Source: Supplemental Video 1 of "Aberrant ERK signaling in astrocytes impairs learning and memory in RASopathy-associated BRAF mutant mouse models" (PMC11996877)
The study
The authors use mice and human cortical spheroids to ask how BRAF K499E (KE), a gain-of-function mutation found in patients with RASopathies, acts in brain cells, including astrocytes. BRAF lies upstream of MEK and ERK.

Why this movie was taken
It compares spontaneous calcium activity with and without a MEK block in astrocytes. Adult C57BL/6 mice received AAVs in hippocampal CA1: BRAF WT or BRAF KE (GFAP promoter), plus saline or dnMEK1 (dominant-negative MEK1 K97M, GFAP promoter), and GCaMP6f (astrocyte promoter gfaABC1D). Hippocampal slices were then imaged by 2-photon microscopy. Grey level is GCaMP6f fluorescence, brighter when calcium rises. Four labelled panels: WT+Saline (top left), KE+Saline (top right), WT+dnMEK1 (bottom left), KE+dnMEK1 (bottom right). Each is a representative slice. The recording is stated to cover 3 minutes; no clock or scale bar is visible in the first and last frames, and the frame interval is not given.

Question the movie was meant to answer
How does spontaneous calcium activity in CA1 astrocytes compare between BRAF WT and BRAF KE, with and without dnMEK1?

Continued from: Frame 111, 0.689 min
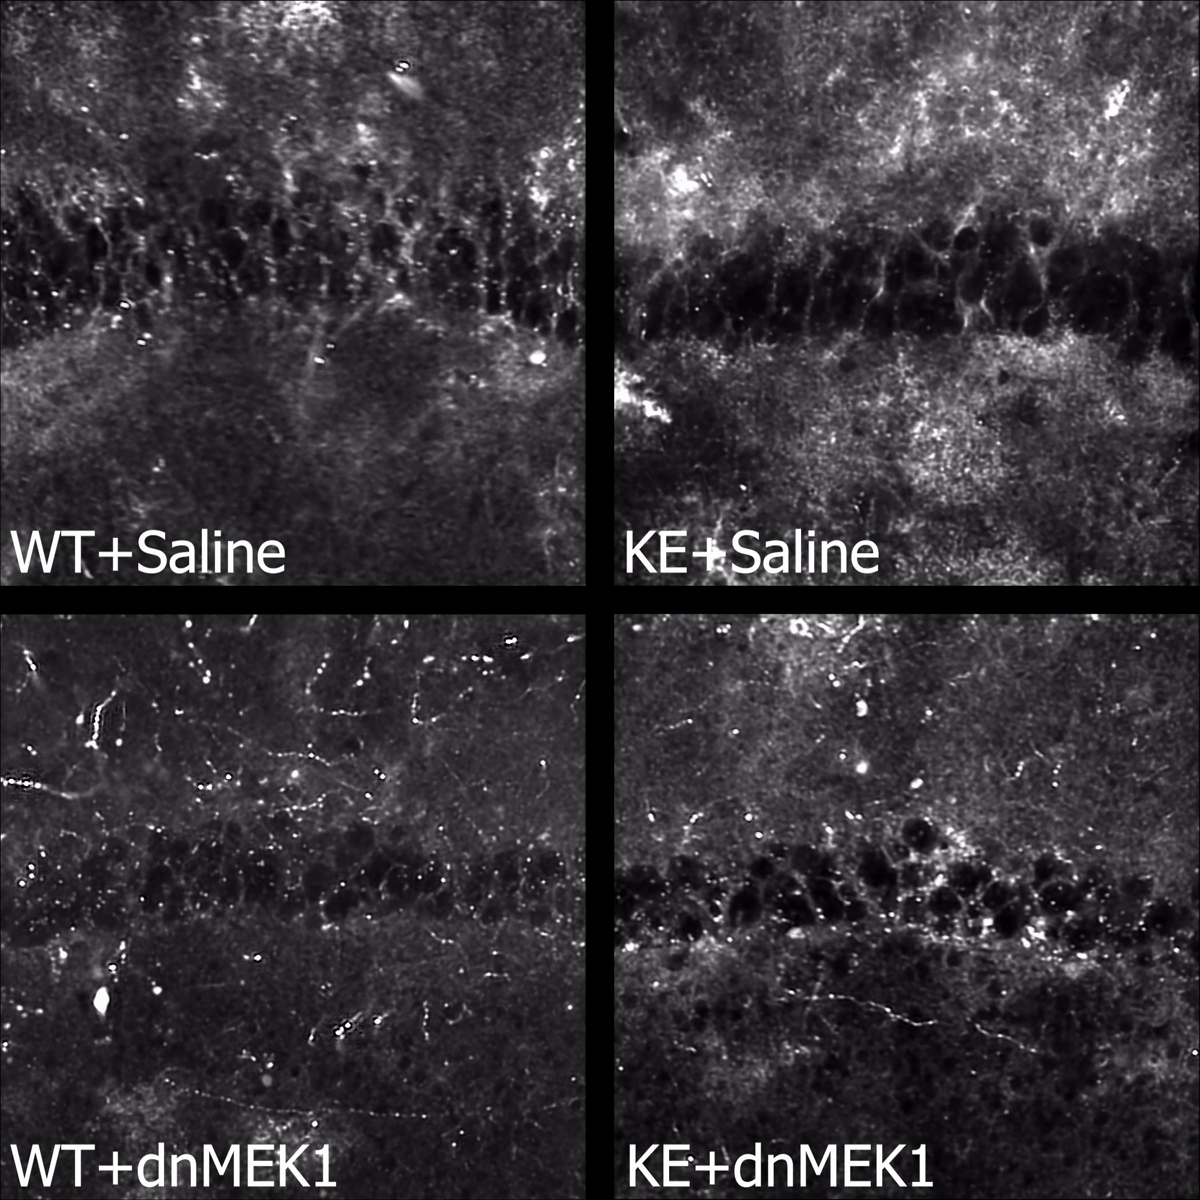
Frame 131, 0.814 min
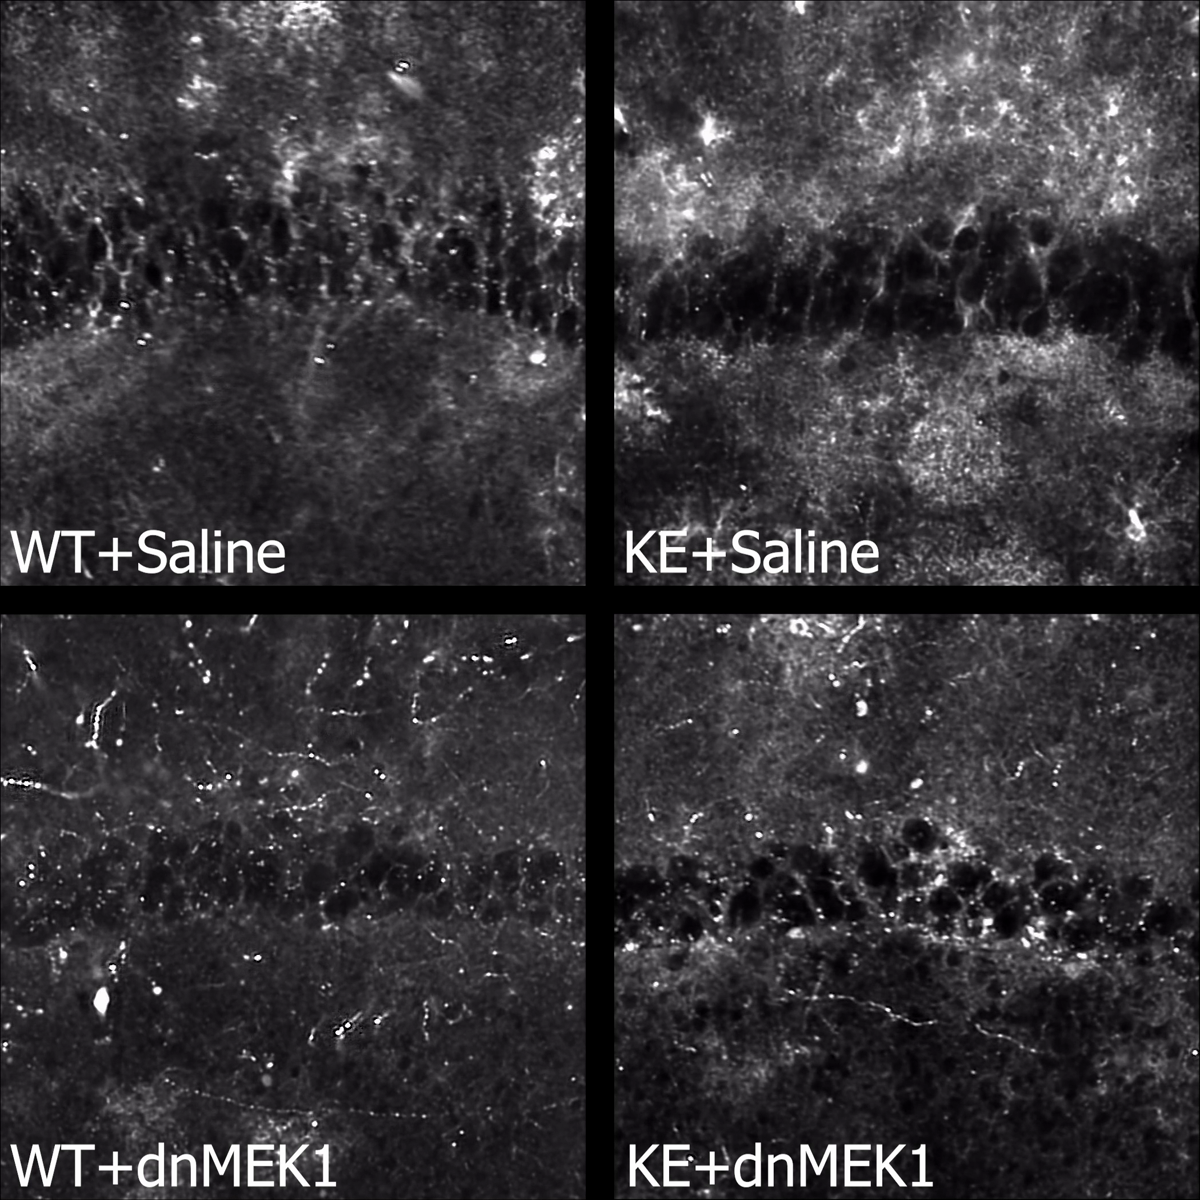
KE+Saline astrocytes have moved their calcium activity to new domains again. Beside the pyramidal layer, signal near the neurons declines over several seconds while a compact, star-shaped site farther out flares and stays up. It occupies the same place as the lagging patch seen earlier, but this time no fresh rise near the neurons comes before it. The far domain can therefore fire alone, which weakens the idea that it is driven from the nearer spot. Across the layer, the long-lasting domain at the slice's edge finally dims, so its slow plateau was a prolonged transient. The branched structure with a ring-like centre rises within the last two seconds. This is its third firing, again about 18 seconds after the last, consistent with a refractory period while ER stores and IP3 receptors recover.

WT+Saline astrocytes raise calcium in a cluster at the layer's edge and in processes between neurons, while those along the opposite border fade. This slice is clearly active, so the KE difference is one of degree. WT+dnMEK1 shows only a faint, diffuse rise in the neuropil, and KE+dnMEK1 stays quiet.

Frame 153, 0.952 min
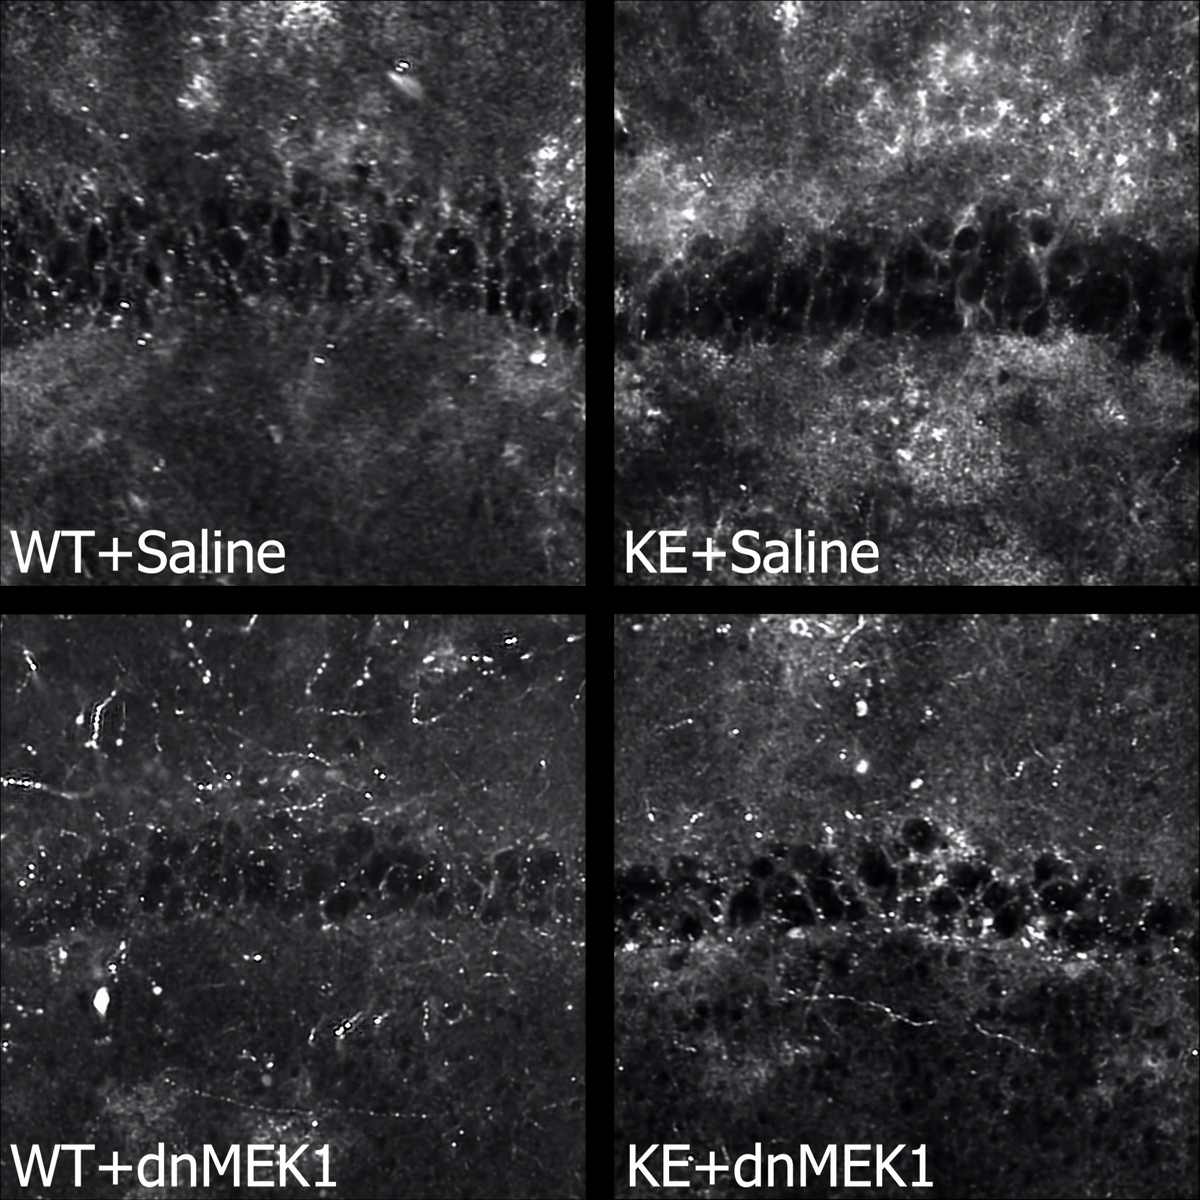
KE+Saline astrocytes are ending several transients and shifting activity to new sites. The ring-centred structure deep in the neuropil holds its calcium for about three seconds, then clears over the next few. The star-shaped site across the pyramidal layer also fades within about five seconds, while the domain at the slice's edge declines through the whole interval, so clearance again differs between domains. By the end, a mesh of branches on the star's side of the layer is brighter, and small spots have risen within and beside the speckled patch. I earlier read that patch as resting signal; its baseline may still be, but it also contains active microdomains.

WT+Saline astrocytes lose signal in the cluster at the layer's edge and in processes between neurons, while small patches deeper in the neuropil slowly rise.

In WT+dnMEK1, a thin process between neurons brightens and the spongy patch deep in the neuropil, which fired before, rises clearly again, so this slice has its own recurrent site. KE+dnMEK1 stays steady, consistent with MEK supporting the KE activity, although WT astrocytes are also quieter with dnMEK1.

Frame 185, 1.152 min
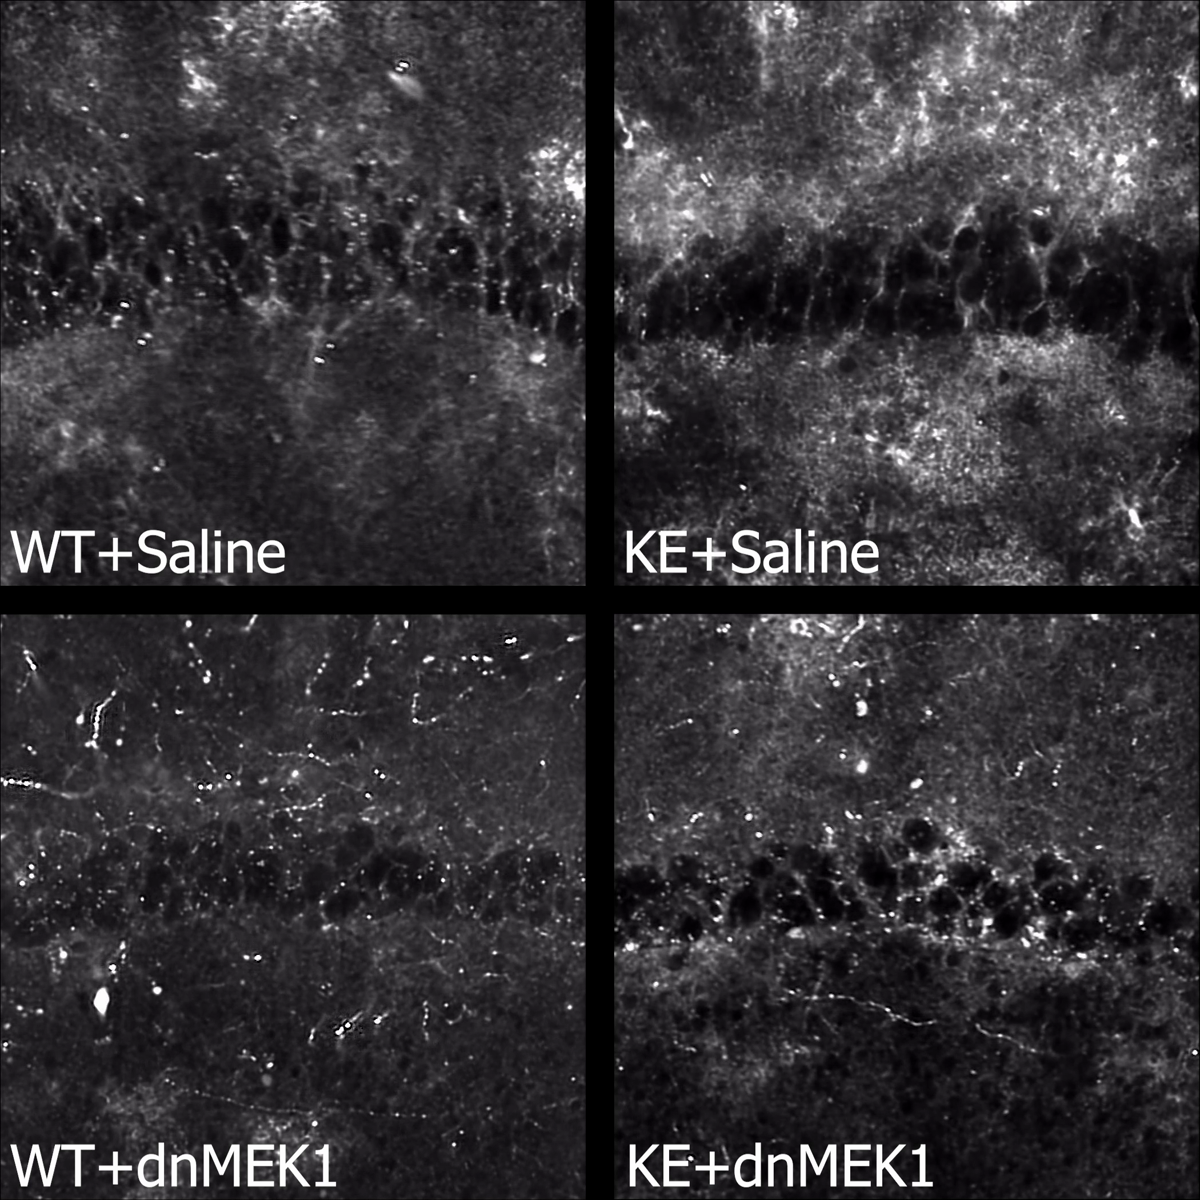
KE+Saline astrocytes again switch between calcium domains. A cluster at the slice's edge, on the side away from the speckled patch, rises within two to four seconds, holds for several more and then subsides, while nearby mesh branches dim. At the margin of the speckled patch a short process brightens, confirming an active microdomain there. Late on, the ring-centred site deep in the neuropil on the patch's side fires again, about 18 seconds after its last rise. Calcium rises first in its thick stem and radiating branches, and reaches the ring about three seconds later, so here it probably spreads from a process toward the soma or endfoot.

WT+Saline astrocytes are unusually active. A deep neuropil patch rises early and stays up, then two branching processes at the pyramidal layer's border brighten over several seconds, and a cluster at the opposite border strengthens. These gradual rises show that WT BRAF supports multi-site activity, so a short window cannot rank the groups.

In WT+dnMEK1, the process between neurons and the deep neuropil patch fade, and a compact spot beside the neurons flares for about five seconds, so single sites still fire. KE+dnMEK1 remains steady.

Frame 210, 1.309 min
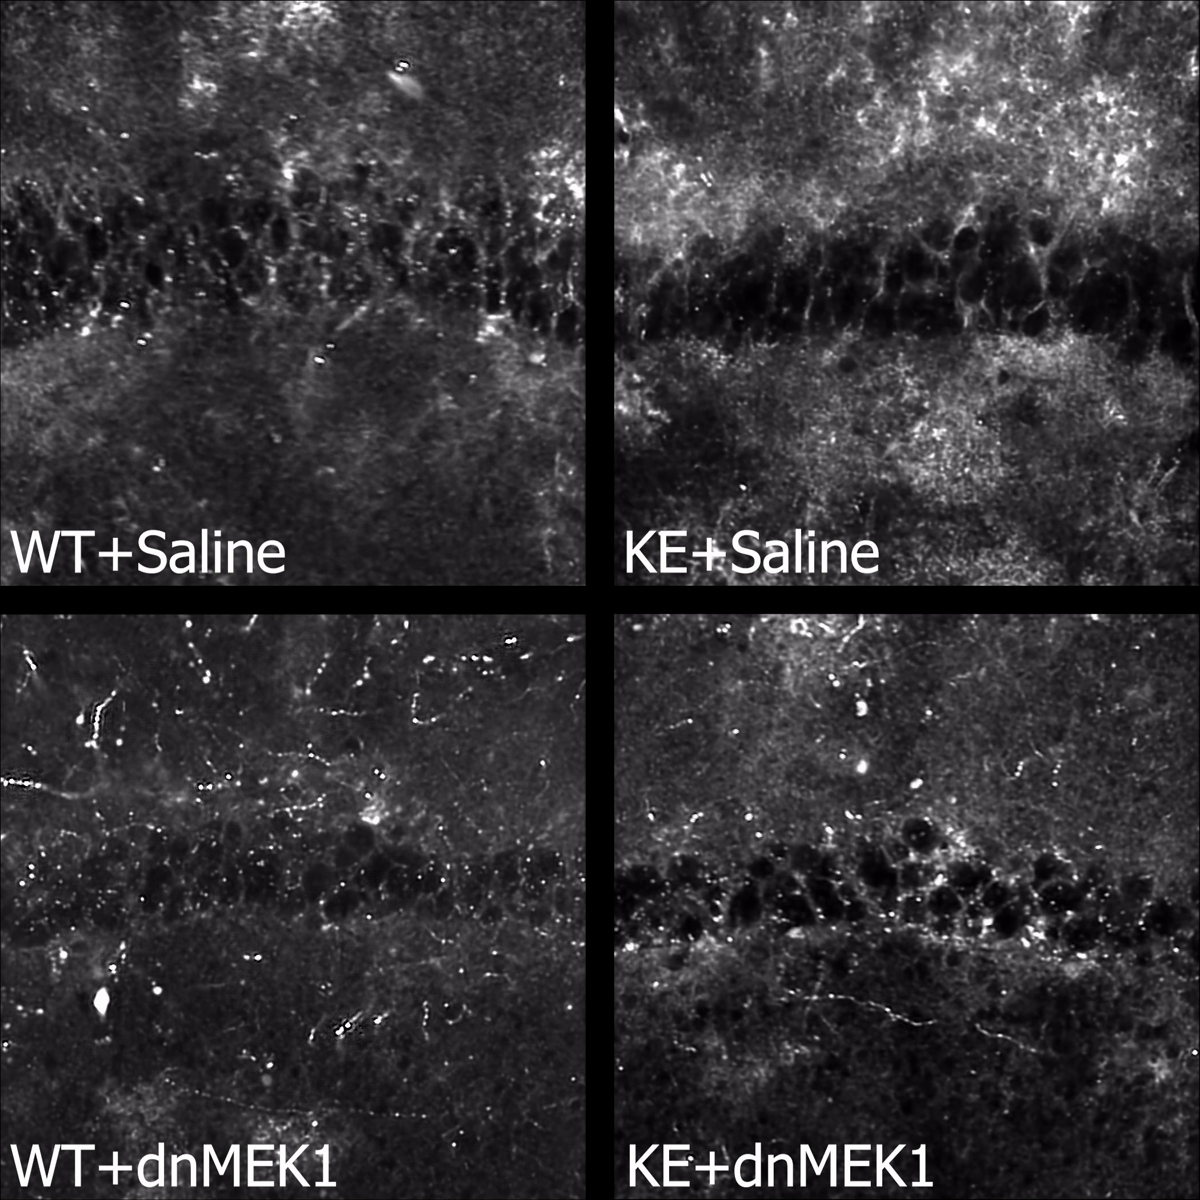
KE+Saline astrocytes end one set of calcium transients as another domain takes over. The ring-centred structure holds its calcium for about five seconds in all, then the ring fades over the next five or so, while its thick stem clears slightly later. Removal is therefore a little slower in the stem, probably because SERCA and plasma-membrane pumps work against a different volume or a longer release there. The short process at the speckled patch also fades. Across the pyramidal layer, a broad mesh of branches toward the slice's edge brightens in the second half and stays up. Its spongy texture suggests many fine processes of one or more astrocytes rising together.

WT+Saline astrocytes also shift sites. The branching process bordering the layer and the deep neuropil patch fade, then separate border clusters rise, one within the last three seconds.

WT+dnMEK1 astrocytes produce a compact late flare beside the neurons, again showing that MEK block does not abolish transients. KE+dnMEK1 now shows one too: a branched patch deep at the slice's edge rises in the last two to three seconds. Activity there is sparse and small rather than absent.

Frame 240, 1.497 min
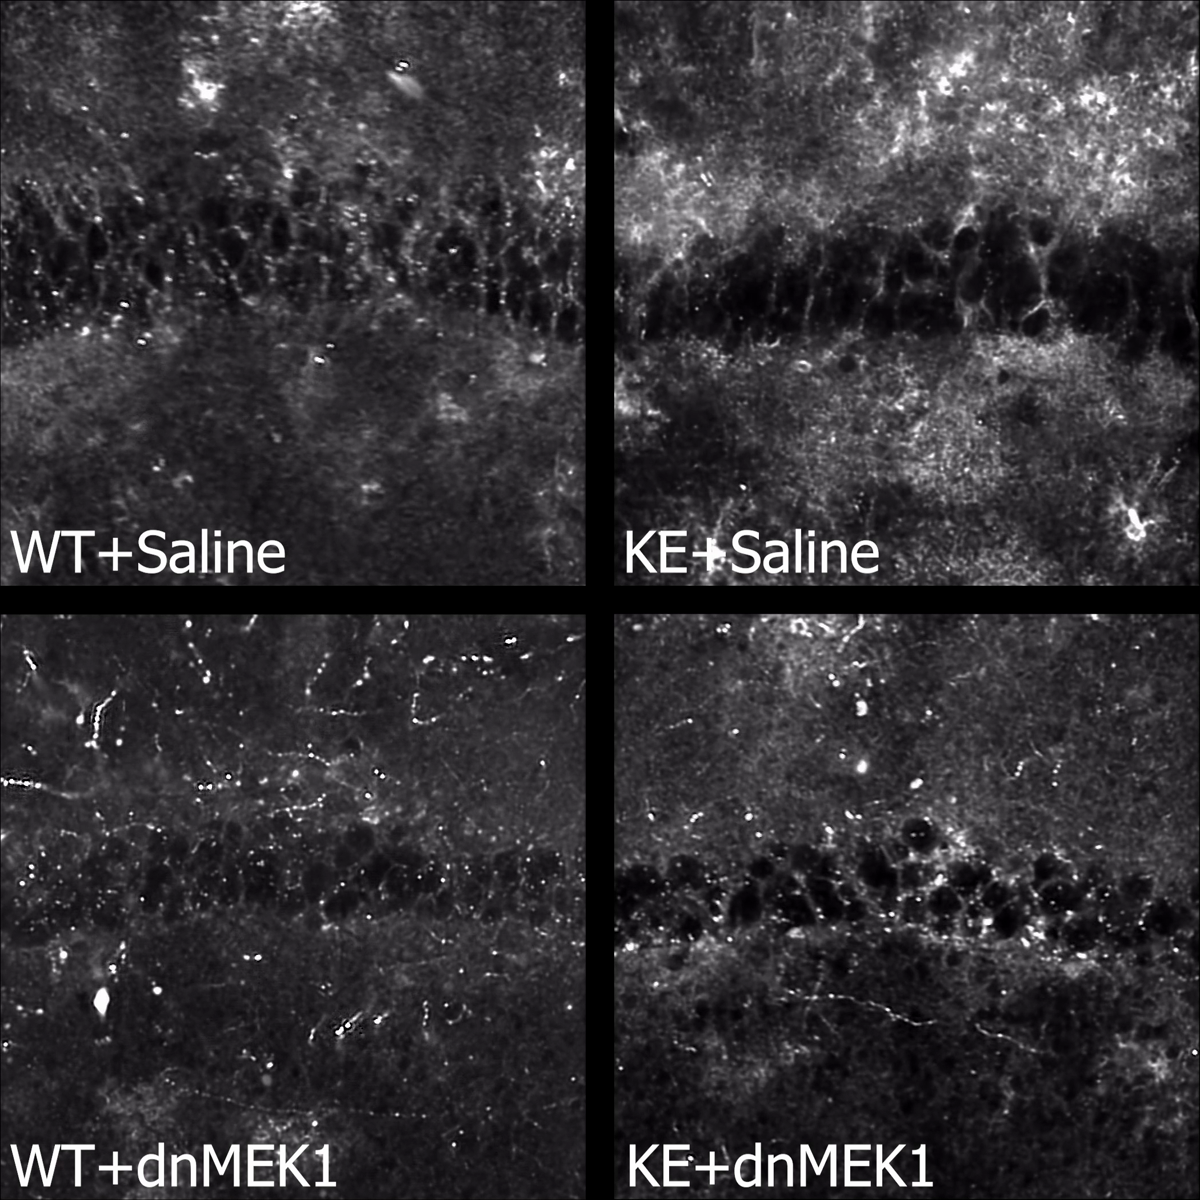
KE+Saline astrocytes fire again at the deep ring-centred site, with the rounded centre and radiating branches flaring over the last two to four seconds. It occupies the same place as the earlier events, so this is one site repeating, now about 20 seconds after its last rise. That recurrence favours a local cycle, probably of ER release and refilling, over random input. Between the neurons, a short process rises within about two seconds and stays up. Across the pyramidal layer, the broad mesh dims as a neighbouring cluster brightens, while a small spot beside the speckled patch flares only briefly.

WT+Saline astrocytes lose calcium in the layer-border cluster and nearby process, then brighten a deep neuropil cluster and, more faintly, patches across the layer.

In WT+dnMEK1, the flare beside the neurons clears within about five seconds, and only small changes replace it. In KE+dnMEK1, the edge patch peaks within the first few seconds and then declines slowly, while neighbouring spots in the same patch rise. This is a real, long transient in KE astrocytes under the MEK block, but it stays in one patch and has no counterpart to the recurrent KE+Saline site.

